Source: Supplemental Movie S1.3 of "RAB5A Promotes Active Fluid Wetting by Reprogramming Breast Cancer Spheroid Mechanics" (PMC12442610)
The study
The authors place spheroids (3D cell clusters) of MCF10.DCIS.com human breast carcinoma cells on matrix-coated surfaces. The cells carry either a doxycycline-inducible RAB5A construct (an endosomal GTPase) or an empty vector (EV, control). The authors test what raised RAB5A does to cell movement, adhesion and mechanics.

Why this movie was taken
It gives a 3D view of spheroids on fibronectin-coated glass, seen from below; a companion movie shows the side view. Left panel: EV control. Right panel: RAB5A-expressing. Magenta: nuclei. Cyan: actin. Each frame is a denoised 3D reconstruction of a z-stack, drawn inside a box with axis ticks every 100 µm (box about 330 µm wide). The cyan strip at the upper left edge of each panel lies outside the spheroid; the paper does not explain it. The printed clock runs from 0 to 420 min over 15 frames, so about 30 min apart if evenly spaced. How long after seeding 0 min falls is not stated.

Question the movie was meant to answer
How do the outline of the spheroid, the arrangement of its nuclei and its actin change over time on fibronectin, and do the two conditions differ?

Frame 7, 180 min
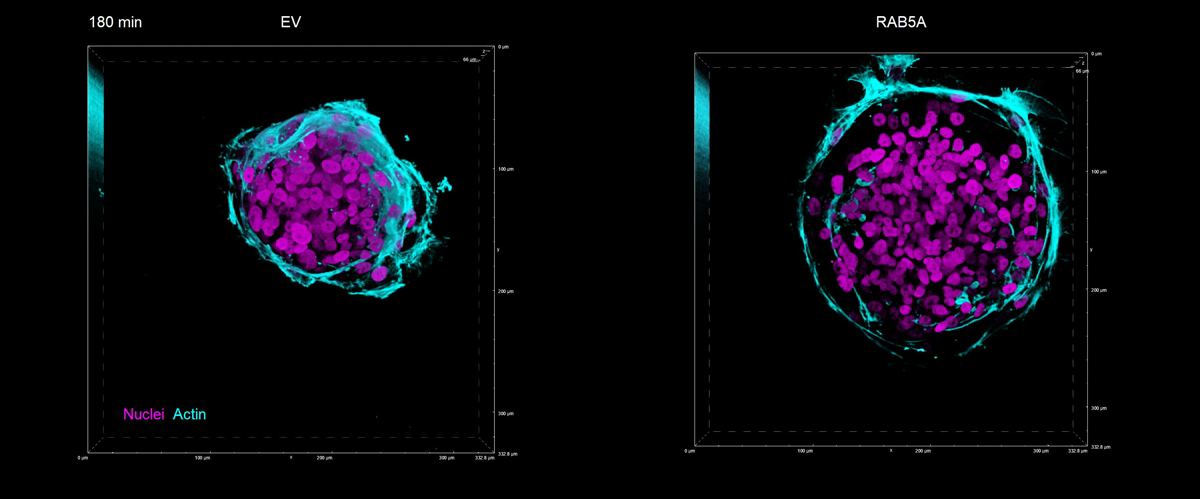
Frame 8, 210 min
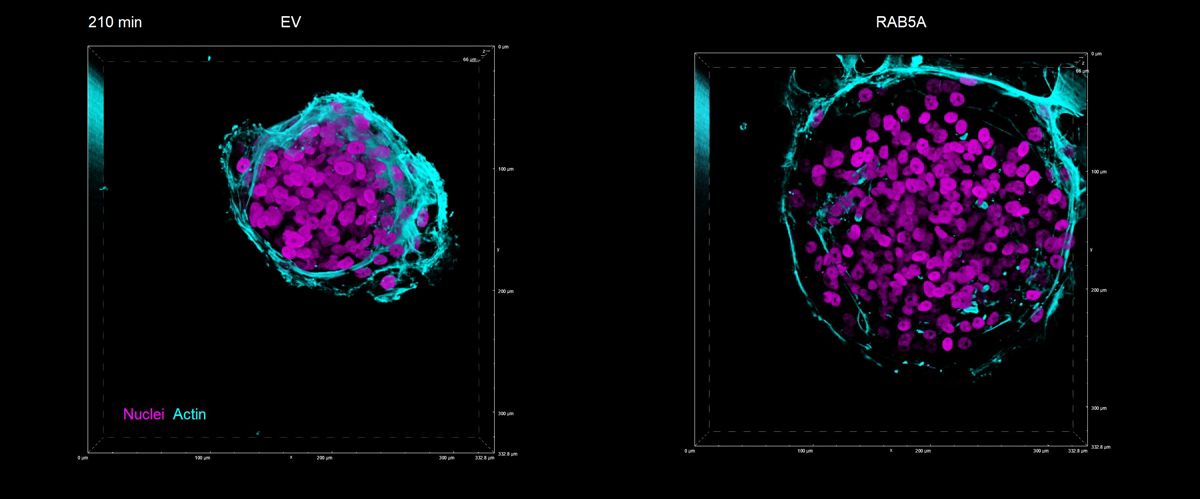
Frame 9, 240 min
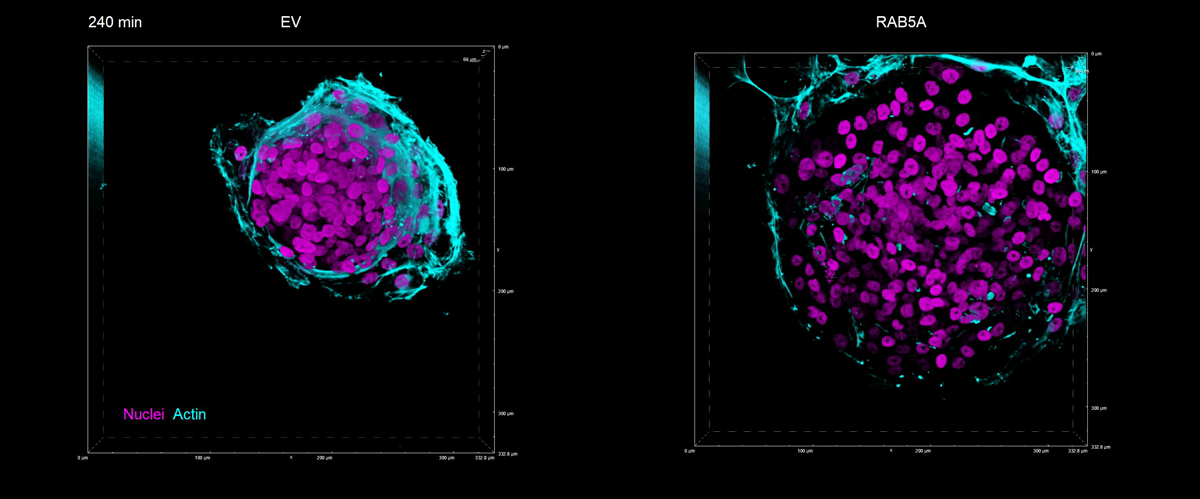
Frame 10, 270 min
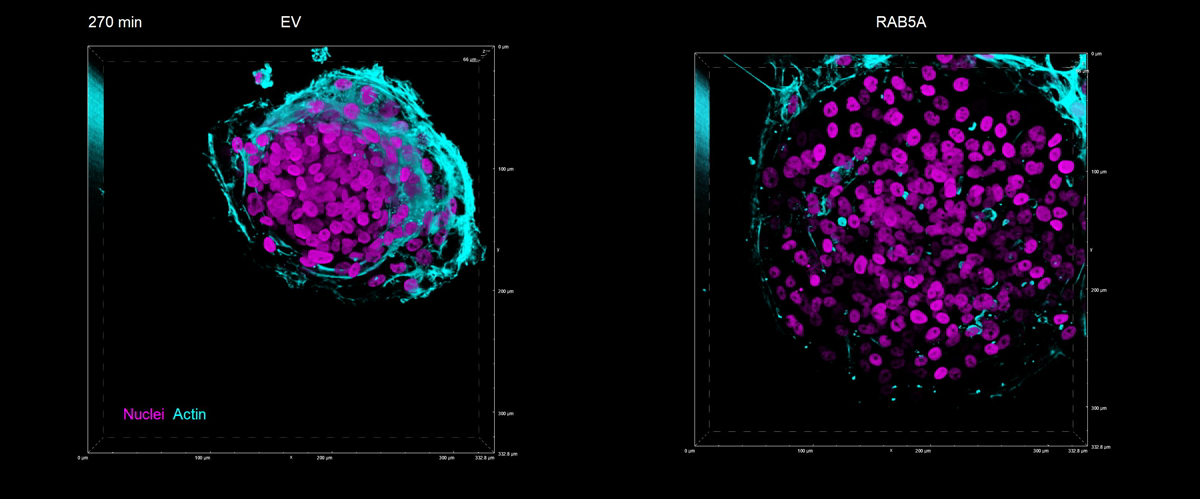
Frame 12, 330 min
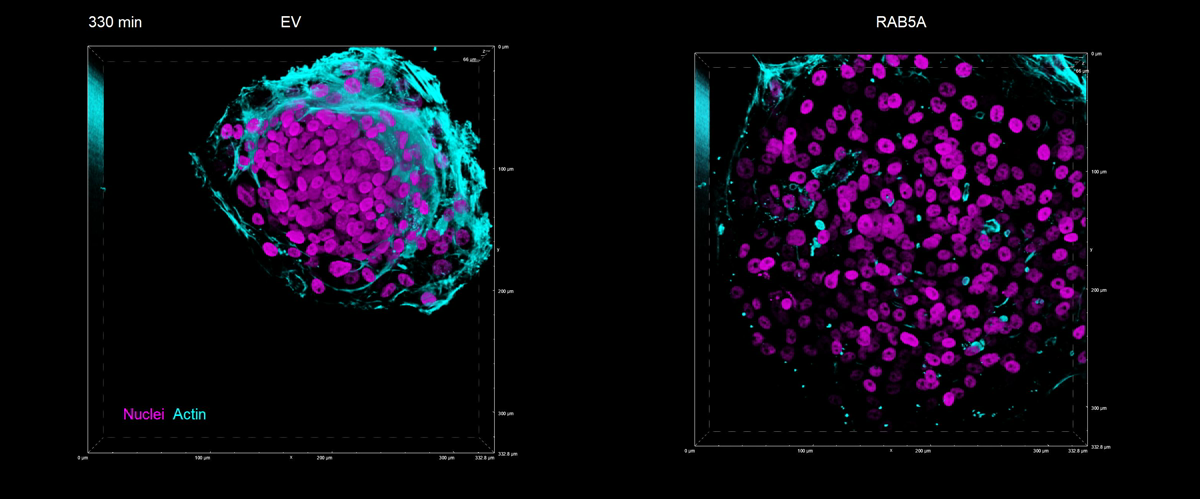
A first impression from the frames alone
The control spreads as a skirt around a standing core, so it does not look like a slower copy of the RAB5A spheroid. Seen: by 420 min the control's actin outline (about 240 µm) is close to that of the RAB5A spheroid at 210 min (about 250 µm), yet the control nuclei remain a crowded, overlapping cluster with a sparse fringe, while the RAB5A nuclei were already dispersed across the whole footprint. From the companion side view recorded in the notes: the control core is still at least 60 µm high, while the RAB5A dome was about 50 µm and falling. Established: in active wetting, the margin and the bulk can decouple, with a thin film advancing around a cohesive aggregate. Inference: RAB5A may change whether the interior drains into the film (tissue viscosity, junction turnover or interlayer cohesion) and not only how fast the margin advances. Actin wrapped around the control wall could be a tensioned cortex that holds the core up.

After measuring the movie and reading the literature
Control tumour ball keeps core while skirt spreads
Control breast cancer spheroids spread a skirt of cells around a core that stays up while RAB5A spheroids collapse into a sheet, as the source paper already says; in this movie the two hardly differ once footprints are matched, and a clear difference appears only at larger footprints in two other movies.

The key test, height and nuclear spacing against contact area in many spheroids, cannot be run here, and what can be measured in the main movie mostly goes against the claimed contrast. This movie holds one control and one RAB5A spheroid. The control's final footprint, 44,000 um2 as seen and about 46,900 by ellipse fit, falls between RAB5A frames 7 and 8 (41,750 and 54,000 um2). There, relative nuclear spread is equal (0.79 against 0.79 and 0.80), core area at moderate coverage is similar, and the control's visible apex lies between RAB5A's two values. Nuclear hull fraction is higher in the control, opposite to the first reader's description. Only the most densely packed area favours the claim (9,460 against 2,900 and 1,360 um2), and about two-fold of that existed at 0 min.

The skirt around a standing core is nevertheless real. In the side view of the same control, width about 32 um up stays near 111-117 um (98 in one frame) while the base grows from 66 to 230 um. In RAB5A the same level widens to 130 um and is gone by 270 min.

Two independent fibronectin pairs follow larger footprints. Across seven times and three thresholds each, the control's centre/edge texture exceeded RAB5A's in 40 of 42 matched readings, from only 2 pairs. Both reversals and a near tie were at the smallest footprint. So the conditions may start alike and part later, which would reconcile the movies; that is inference, and texture is only a proxy for height.

The explanation is largely in print. The paper gives the control a cap, foot and precursor film, calls RAB5A flat and extensile, shows a stiff control core pressing on the substrate, and says the RAB5A core can flow. Its Fig 2b and fixed Fig S2b show the same contrast. An earlier aggregate model already has a film fed by permeation from an aggregate of near-constant contact radius (PMC5691206).

Seen: constant control core width, RAB5A collapse, persistent core in two other pairs. Untested: interior drainage as cause, viscosity, and a tensioned wall. The wall idea is weak: the signal is one-sided from the start, its label is inconsistent between text and movie legend, and blebbistatin did little to controls. Fig S1 itself was not available, only its legend.

Verdict: real pattern, mismatched comparison, already described. What remains new is a small equal-footprint comparison, not yet a measurement of height.

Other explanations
1) Slower copy on one shape-versus-area curve. For: overlap in the main movie; paper says controls reach a monolayer after a much longer time. Against: 40 of 42 readings in 2 pairs. About 45% for the main-movie pair alone, about 12% across the 3 fibronectin pairs.
2) Tensioned actin cortex on the wall holds the core up. For: bright cyan wall. Against: one-sided and present at 0 min by eye; blebbistatin changed EV speed slightly and persistence not significantly (n = 2). Channel identity is inconsistent: the text and Fig S1e legend say membrane, movie legend says actin; Methods describe the membrane dye on several samples stained every 2 h, so a continuous 30-min series fits the actin dye better (inference). No ablation or core-height test. About 10%.
3) Depth, clipping and labelling artefact. Cut stack tops, fading, opaque rendering, EV nuclei denser at 0 min. Likely contributor (about 60%) to the packing and height contrast in the main movie; cannot create the skirt and core seen in phase contrast.
4) Texture is not height. The texture ratio could reflect rounder cells near the EV core rather than thickness. Not excluded (about 25% as a main contributor).
5) Size difference: starting projected areas 12,700 and 11,900 um2; volumes not measurable. About 10%.

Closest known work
PMC12442610 (source; opened): same spheroids, movie and reading; differs in comparing by time, not footprint.
PMC5691206 (opened, keyword passages): aggregate on fibronectin spreads a precursor film by permeation from an aggregate whose contact radius stays near its starting radius. This is the standing core with a skirt, as a known model; differs in having no RAB5A or fluidised comparison.
PMC11908352 (opened, abstract and keyword passages): same cell line; IRSp53 loss fosters active wetting with modelled lower bulk viscosity and contractility; differs in gene.
PMC10156599 (not opened, search abstract only): tissue fluidification in invasive breast cancer.
Left as new: only the equal-footprint comparison (2 pairs, texture proxy).

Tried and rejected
Nuclear nearest-neighbour spacing and local density: did not separate conditions (EV 11.5 um at 420 min, RAB 12.0 and 12.7) and unreliable because opaque overlapping nuclei are under-counted. RAB5A areas after frame 8: spheroid leaves the frame. Late RAB5A segmentation in S1.1: area falls after frame 46, not used. First texture run misread the S2.1 scale; replaced by a check (bars 77 and 90 px). Sector measurement of wall actin gave no output and was not rerun; the one-sidedness is by eye. First reader's 60 um control height: only a lower bound, perspective and fading prevent an exact value. Classical aggregate-wetting papers cited by the source were not found in the open search.

